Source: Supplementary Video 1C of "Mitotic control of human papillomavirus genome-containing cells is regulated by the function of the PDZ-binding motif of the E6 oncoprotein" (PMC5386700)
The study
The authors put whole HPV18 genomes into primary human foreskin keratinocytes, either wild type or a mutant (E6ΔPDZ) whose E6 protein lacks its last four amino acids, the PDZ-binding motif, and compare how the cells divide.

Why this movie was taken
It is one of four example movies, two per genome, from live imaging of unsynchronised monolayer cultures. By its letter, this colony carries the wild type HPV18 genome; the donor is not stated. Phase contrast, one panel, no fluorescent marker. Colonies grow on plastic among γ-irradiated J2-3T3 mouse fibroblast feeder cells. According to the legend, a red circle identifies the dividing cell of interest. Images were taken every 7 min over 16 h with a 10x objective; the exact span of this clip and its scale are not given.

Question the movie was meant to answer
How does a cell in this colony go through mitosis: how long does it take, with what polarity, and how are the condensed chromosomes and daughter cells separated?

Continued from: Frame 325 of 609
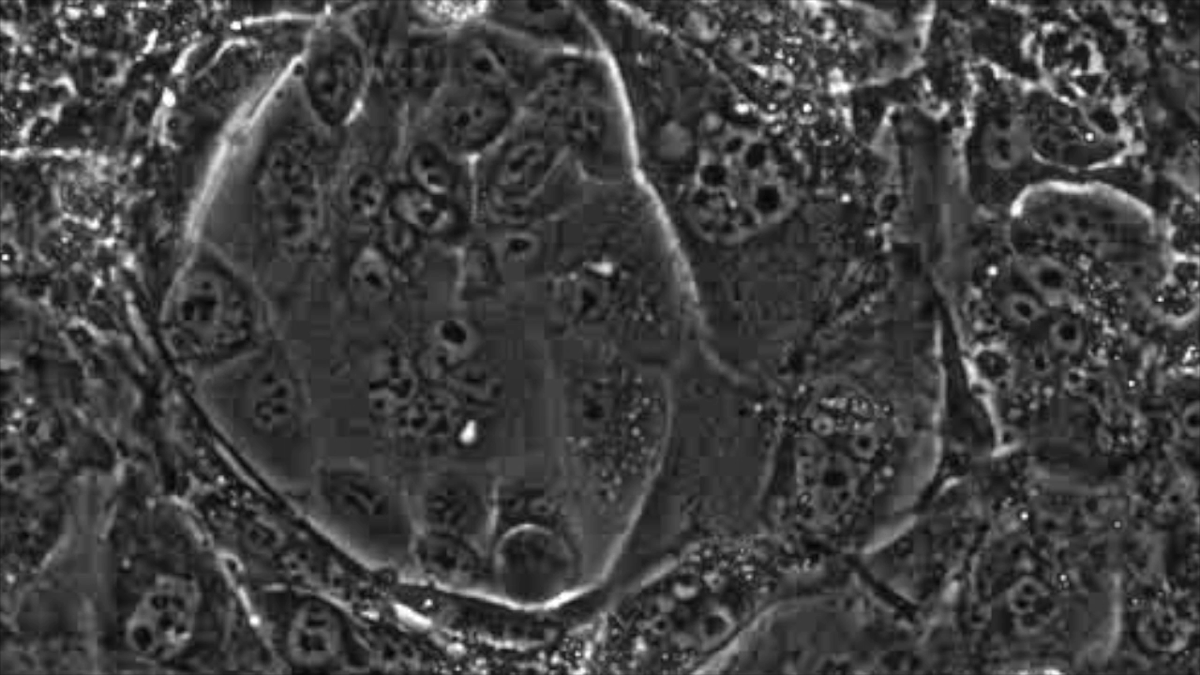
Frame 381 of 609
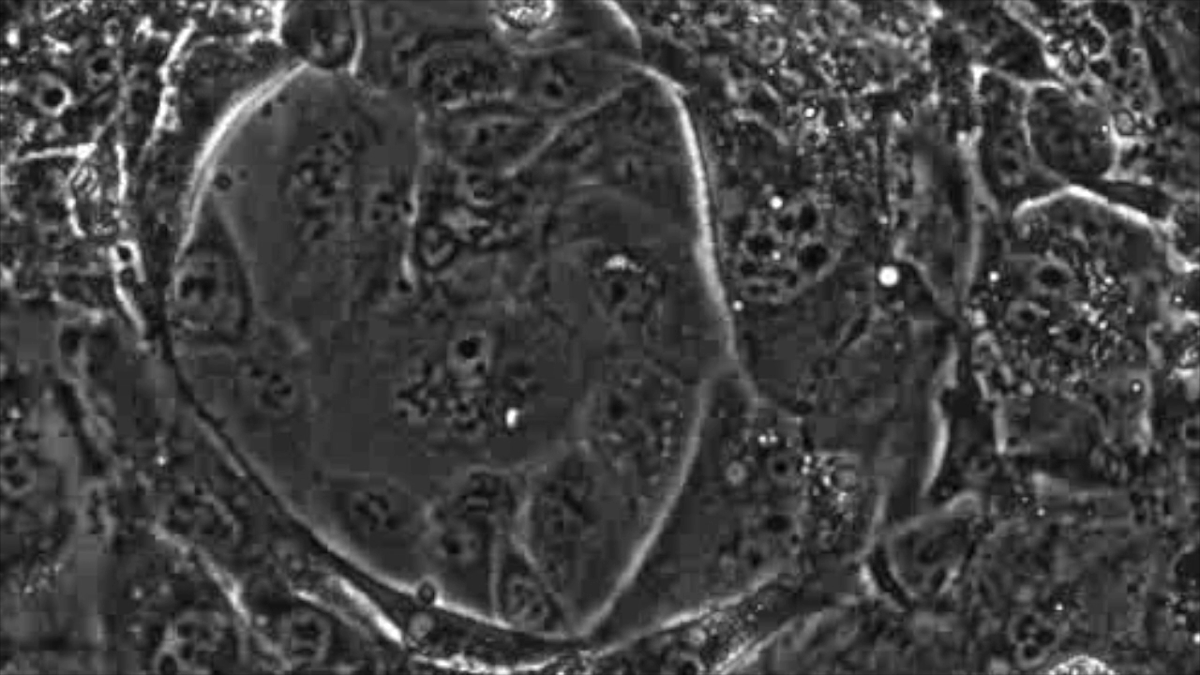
The keratinocyte that rounded below the recent daughters at the lower margin divides. Within one step its sphere is replaced by two compact lobes with a thick, kinked bright border between them, one dark lobe against the margin and one toward the colony centre. The older nuclei above and beside it are still present, so these are two new cells rather than one flattening cell and its neighbour. The axis runs obliquely across the margin, unlike the earlier divisions along it, and both daughters remain in the monolayer. Rounding to separation took roughly 30 min. The daughter at the margin narrows to a wedge and regains a nucleus with nucleolus-like bodies over about an hour; its sister merges with the broader area above. No chromatid bands are resolved.

The sheet now advances steadily on the formerly receding side while the old leading margin hardly moves, so net migration has reversed. That edge stays smooth and unbroken, consistent with coordinated protrusion behind intact junctions.

At the opposite upper corner, an elongated cell shifts outward and becomes rounder late in the interval. It could be entering mitosis or simply being displaced.

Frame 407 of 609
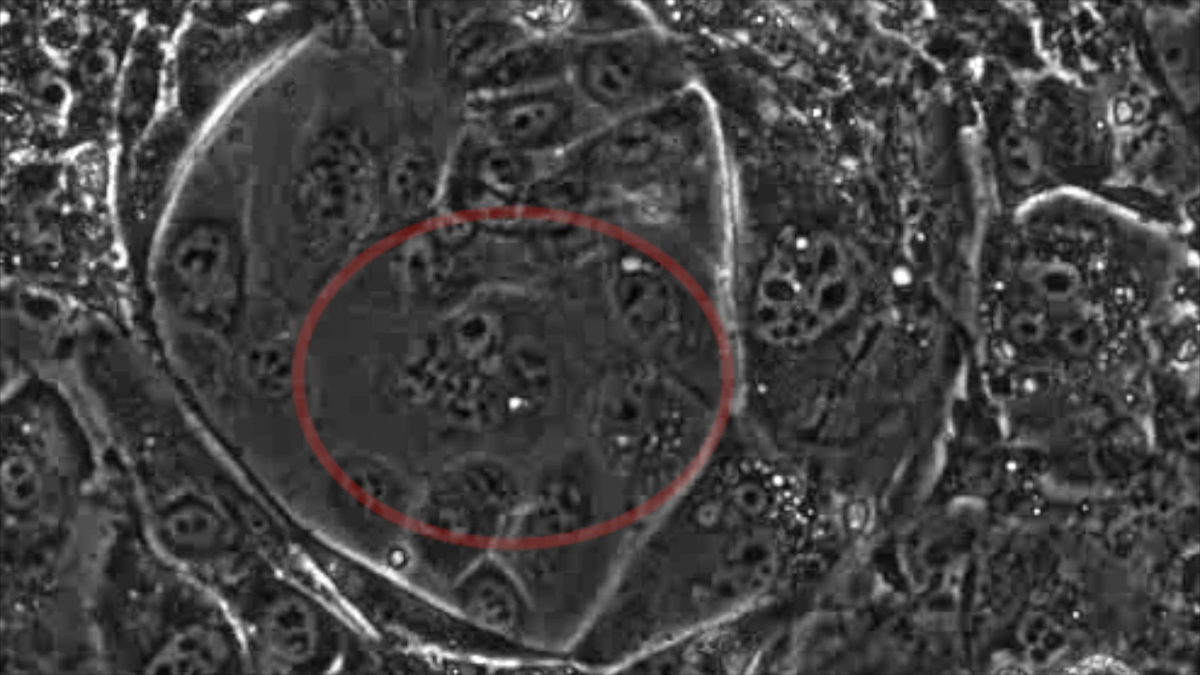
The marked keratinocyte is still in interphase. The circle is wide enough to include several neighbours, but it centres on the very large, flat cell in the broad thin region. Its nuclear area keeps its dark nucleolus-like bodies, so there is no sign yet of nucleolar disassembly, and the cell has not rounded. Beside its speckled main nucleus lie a rounder one with a single prominent nucleolus and a fainter one, with no border visible between them. The cell may therefore be multinucleate or have a lobed nucleus, perhaps after an earlier failed division, but overlapping cells could look the same.

The crowded cells above it rearrange abruptly late on: a dark tangle resolves into separate nuclei and taut borders, suggesting junctional remodelling rather than a visible division. At the lower margin, the narrow wedge shortens into a domed cell beneath a Y-shaped junction and keeps its nucleus. The rounded cell at the upper corner leaves that spot early, without a furrow or identifiable daughters, so displacement now looks likelier than mitosis.

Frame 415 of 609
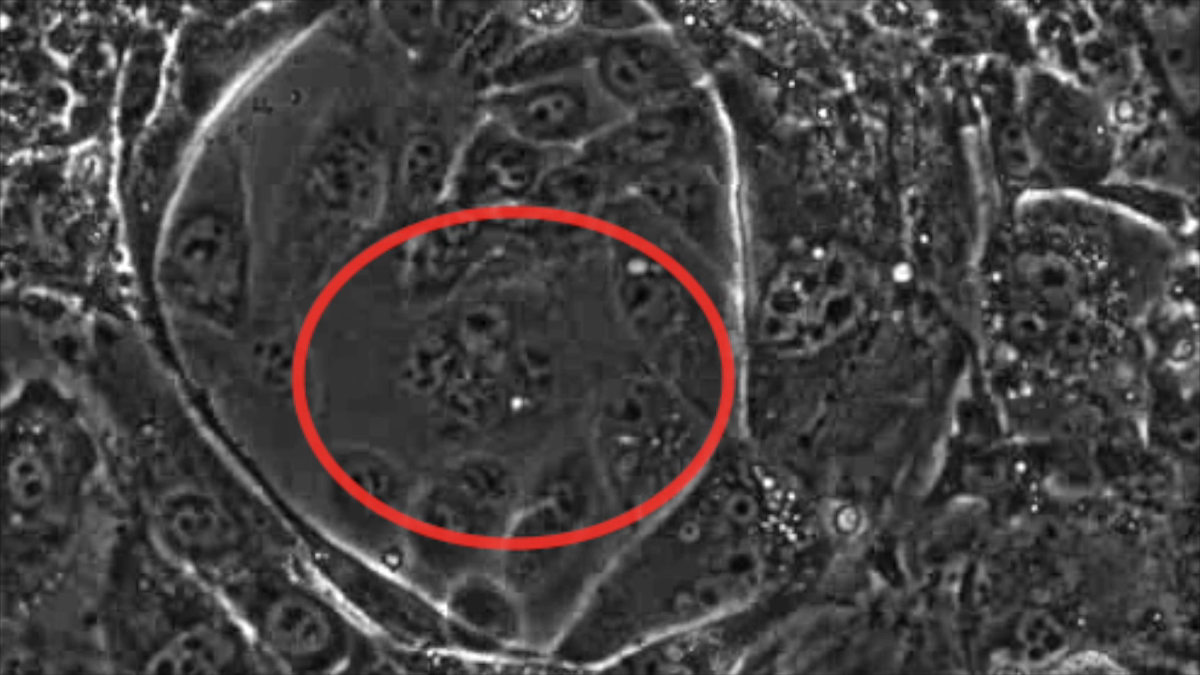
The keratinocyte at the lower margin, just outside the circle, rounds up within about one picture step. The arms of the Y-shaped junction above it collapse, and a smooth, bright-rimmed sphere replaces the domed wedge cell. Its nucleus is no longer distinct, so early mitosis, with cortical tension rising as nucleoli disassemble, is possible, but no plate is resolved. This cell is a daughter of the division here a little under two hours ago. That is far too soon for a second normal cell cycle, so non-mitotic contraction or the start of cell death is more likely.

The circled giant cell stays flat and in interphase. Its nuclear area keeps its cluster of nucleolus-like bodies, and the round nucleus beside it merely loses contrast at the last step. The curved ridge above these nuclei broadens and then fades, probably a membrane fold or neighbouring border shifting rather than mitotic rounding. Beyond the circle, the sharp upper corner of the colony relaxes into a smooth curve, suggesting local tension has eased.

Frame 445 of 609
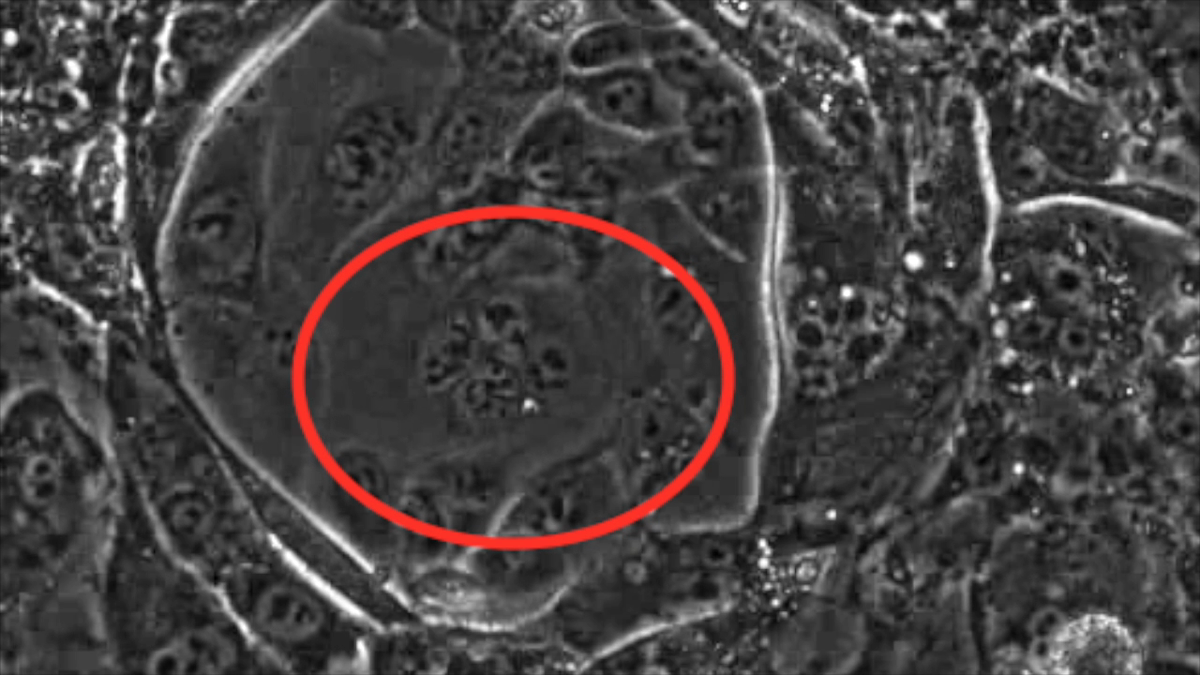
The circled giant keratinocyte is still in interphase. It stays flat, and its nuclear area keeps many dark nucleolus-like bodies, now gathered in a clearer rosette of rounded lobes with no cell border between them. This favours a multinucleate or lobed nucleus within one cell, though overlap is not excluded. Nothing yet shows chromosome condensation or rounding.

At the lower margin, the sphere loses its smooth outline and becomes a granular, refractile lens lying along the margin under an arched border. It shows no plate, furrow or pair of daughters and regains no clear nucleus, so this recent daughter is more likely dying than dividing, though an arrested cell could look similar.

Nearby, the colony edge beside the circle holds for several pictures, then abruptly extends a broad thin sheet with a squared corner, while the adjacent lower tip rounds back. Release of a feeder adhesion, followed by actin-driven spreading, probably explains this speed. The feeder nucleus alongside keeps its large nucleoli, as expected for a non-dividing cell.

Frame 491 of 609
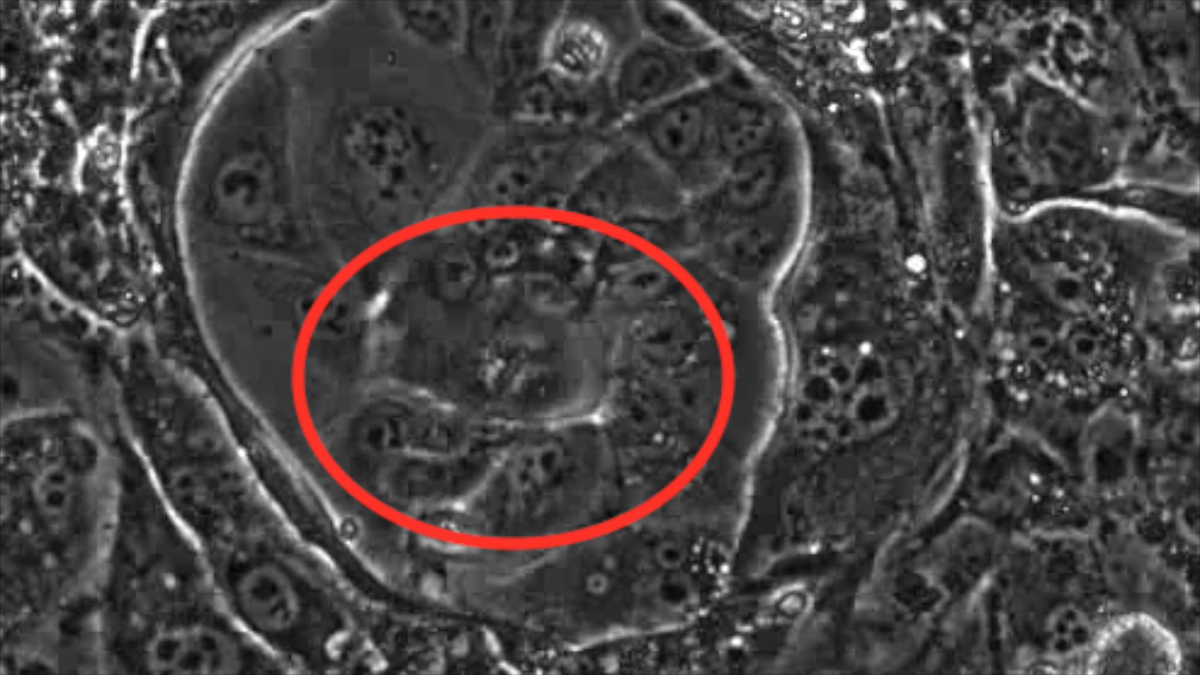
The circled giant keratinocyte has now probably entered mitosis. Its rosette of nucleolus-like bodies first loses definition and then, within about two picture steps, breaks up into an irregular granular patch, as expected when nucleoli disassemble and chromosomes condense. The lobes change together, which supports my reading of one cell with a multinucleate or lobed nucleus sharing a cytoplasm. Its broad edges then draw in, leaving bright, taut borders with pointed corners still attached to neighbours. Cortical tension is probably rising while adhesions hold. I see no resolved plate, so its polarity remains unknown.

A much smaller neighbour inside the circle, toward the lower margin, meanwhile runs through a whole division. It rounds, shows two dark bars that are probably separating chromatids, and is cut by a bright border into two compact daughters that soon flatten beneath the giant cell, all in about five steps, or 35 min. Its axis also runs roughly across the nearby margin.

The colony margin beyond dents inward at about the same time, perhaps because the giant cell's pull passes through intervening junctions. At the lower edge, the lens-shaped cell stays compact and refractile, which favours death. Near the top, a rounded refractile cell with mottled contents persists, either mitotic or dying.

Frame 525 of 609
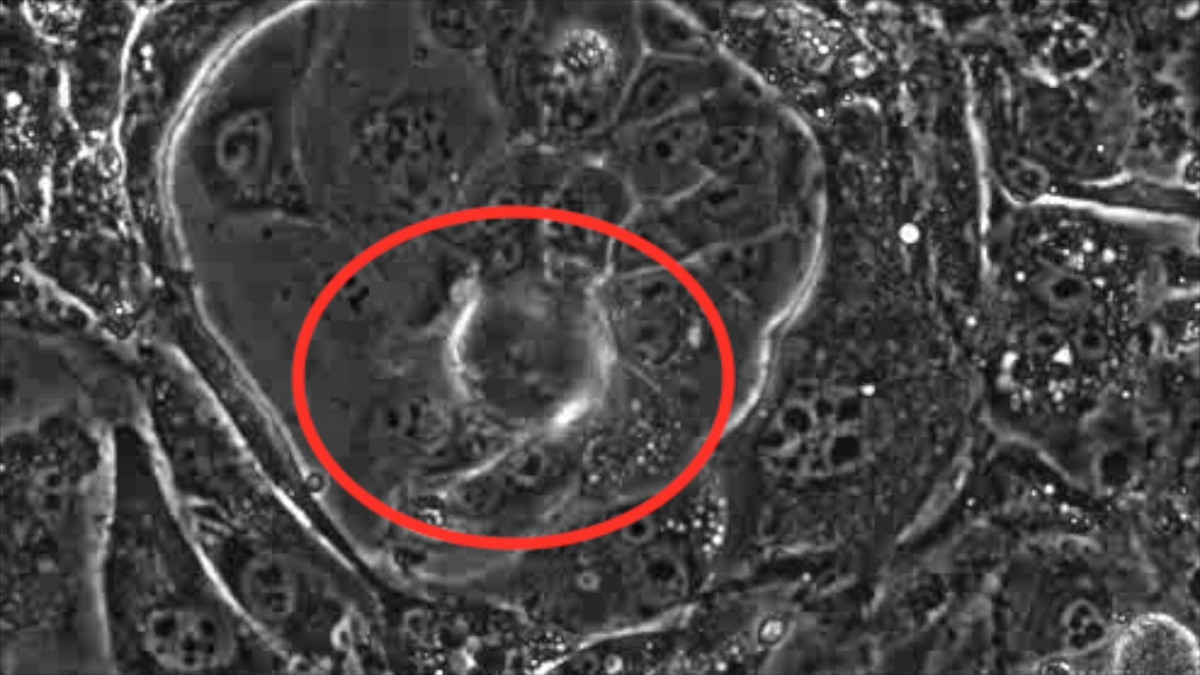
The circled giant keratinocyte completes mitotic rounding, which strengthens my reading that it has entered mitosis. Its broad edges draw in steadily from a contracted polygon to a cup, then to a nearly spherical body with a thick bright rim, probably as cortical actomyosin tension and internal pressure rise together. This takes roughly seven to eight picture steps, perhaps 50 to 55 min, slower than the rounding at the upper margin, as might be expected when so broad a cell must release its adhesions. One corner stays tethered by a taut border running between the cells below, and borders above also converge on it, so some contacts probably persist and could help orient the spindle.

The granular patch blurs into faint mottling. I see no nucleoli, plate, chromatid bands or furrow, so this looks like prometaphase or an unresolved metaphase, and its division axis remains unknown.

Near the top, the mottled refractile cell stays round and granular throughout without forming a plate or furrow, favouring death over mitosis.

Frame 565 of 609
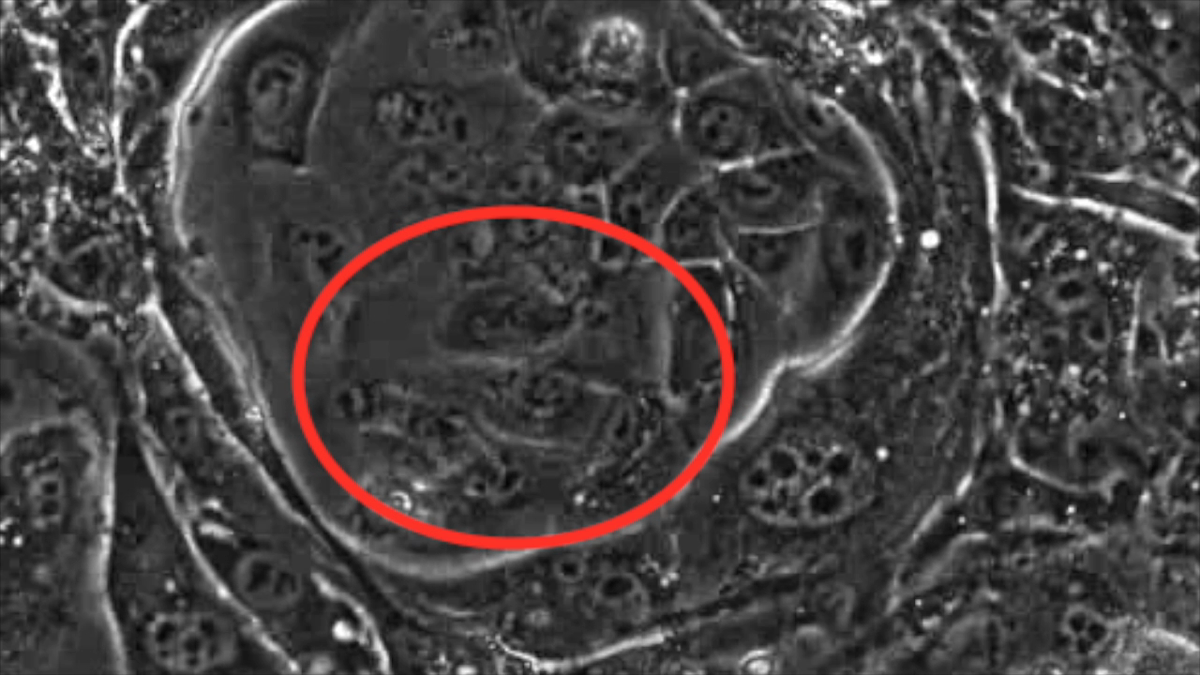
The giant keratinocyte divides, confirming that its rounding was mitotic. Its bright rim breaks up over a mottled centre, then within about one picture step a furrow, probably closed by an actomyosin ring, leaves two touching lobes: a compact, highly refractile one toward the colony centre and a broader, flatter one toward the lower margin. The axis therefore lies roughly across that margin. The smaller lobe may sit higher or simply respread later, so unequal volume is not proven.

A bright border then separates the two cells, and both flatten within about three steps, perhaps 20 min, and remain in the monolayer. Dark nucleolus-like bodies return in both some 30 to 40 min after furrowing, suggesting that nuclei have re-formed. Loss of the nucleoli to separation took 13 or 14 steps, roughly 90 to 100 min, against about 20 to 45 min for the smaller cells that divided nearby. Many chromosomes to align, or spindle poles to cluster, could cause such a delay. I see no third daughter or chromatin bridge, but no plate or chromatid bands resolved, so faithful segregation of a possibly multinucleate cell's chromosomes remains unproven.

The formerly receding side keeps advancing, and cells behind it rearrange their borders as its notch deepens.

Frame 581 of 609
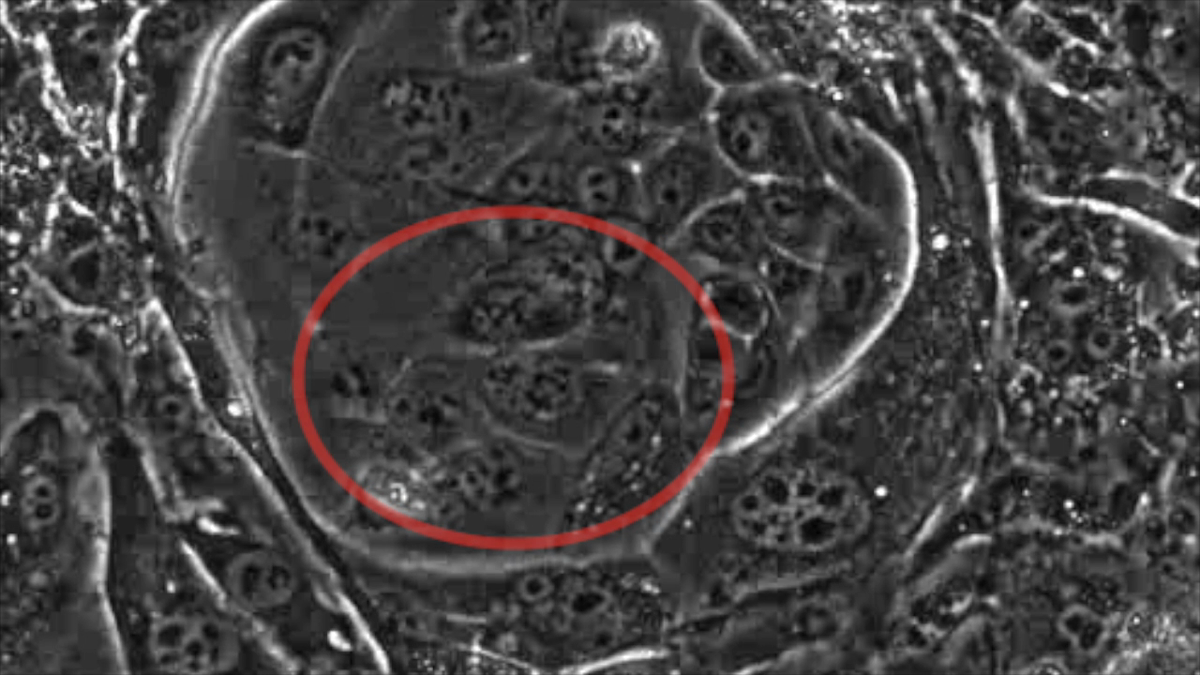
The giant keratinocyte's two daughters are settling into interphase. Both stay flat and adjacent across the border formed at cytokinesis, and their nucleolus-like bodies sharpen into clusters, as expected when decondensing chromosomes resume ribosomal RNA synthesis. The daughter toward the colony centre shows a broad, perhaps lobed nuclear area, but an overlapping neighbour could look similar, so I cannot say whether each daughter received a single nucleus. The circle fades as this division ends.

Beside them, just behind the notch, a narrow keratinocyte changes shape abruptly: an elongated body with bright, curved caps at its two ends appears within one step, then gives way to a smaller round outline above a less distinct oval one. This may be a rapid division, but with no chromatid bands or clear furrow, rounding or death of one cell remains possible.

The notch straightens at almost the same time as the margin advances, so the inward pull there has probably relaxed while protrusion continues. Nearby borders shift too, consistent with mechanical coupling through junctions.

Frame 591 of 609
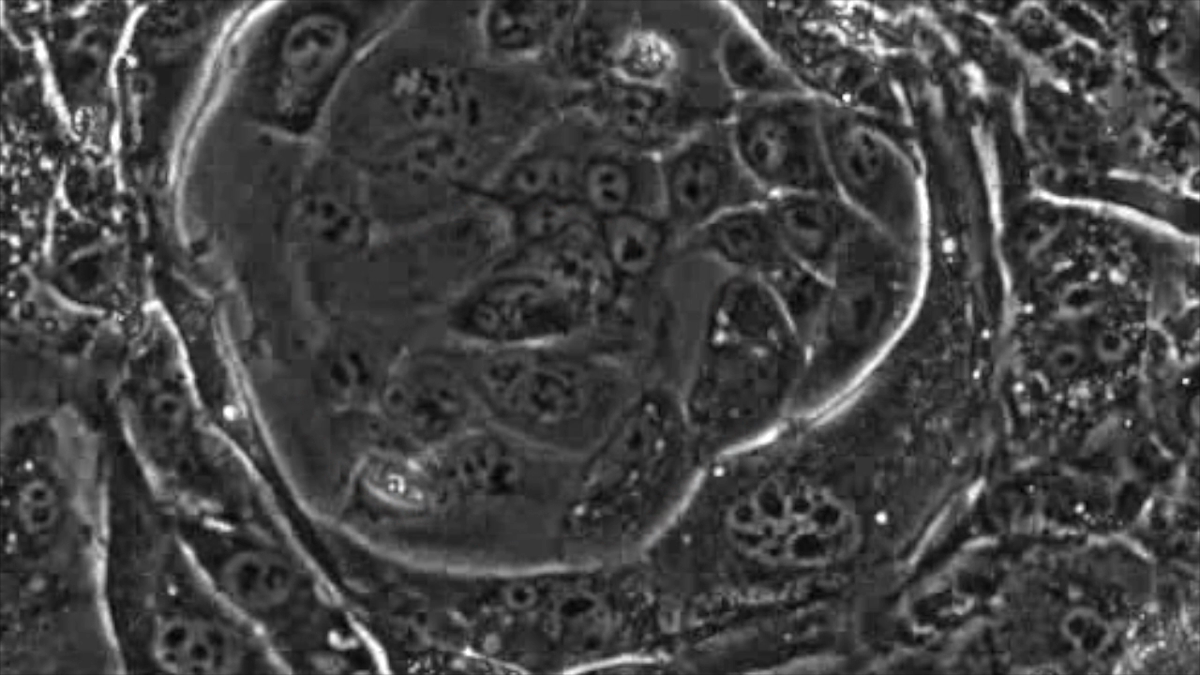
The narrow keratinocyte behind the notch is relaxing into the sheet. Over about two picture steps, the round outline opens, the bright border between it and the oval below breaks into short segments, and a broader, flatter area fills the space. This loss of rounding takes about as long as daughter flattening did in the earlier divisions, so mitotic exit is plausible. Death looks less likely because the area spreads rather than shrinks, although a few refractile granules persist. I cannot resolve two nuclei or a stable new border, so division remains unproven.

The giant keratinocyte's daughters remain adjacent and flat, with nucleolus-like bodies and the border between them still visible, so neither their separation nor the re-formation of their nuclei shows any sign of reversing.

The colony margin bulges outward on both sides of the notch, whose angle sharpens again, so the straightening I noted was brief. Protrusion probably continues on either side while a junction or adhesion restrains the edge there.

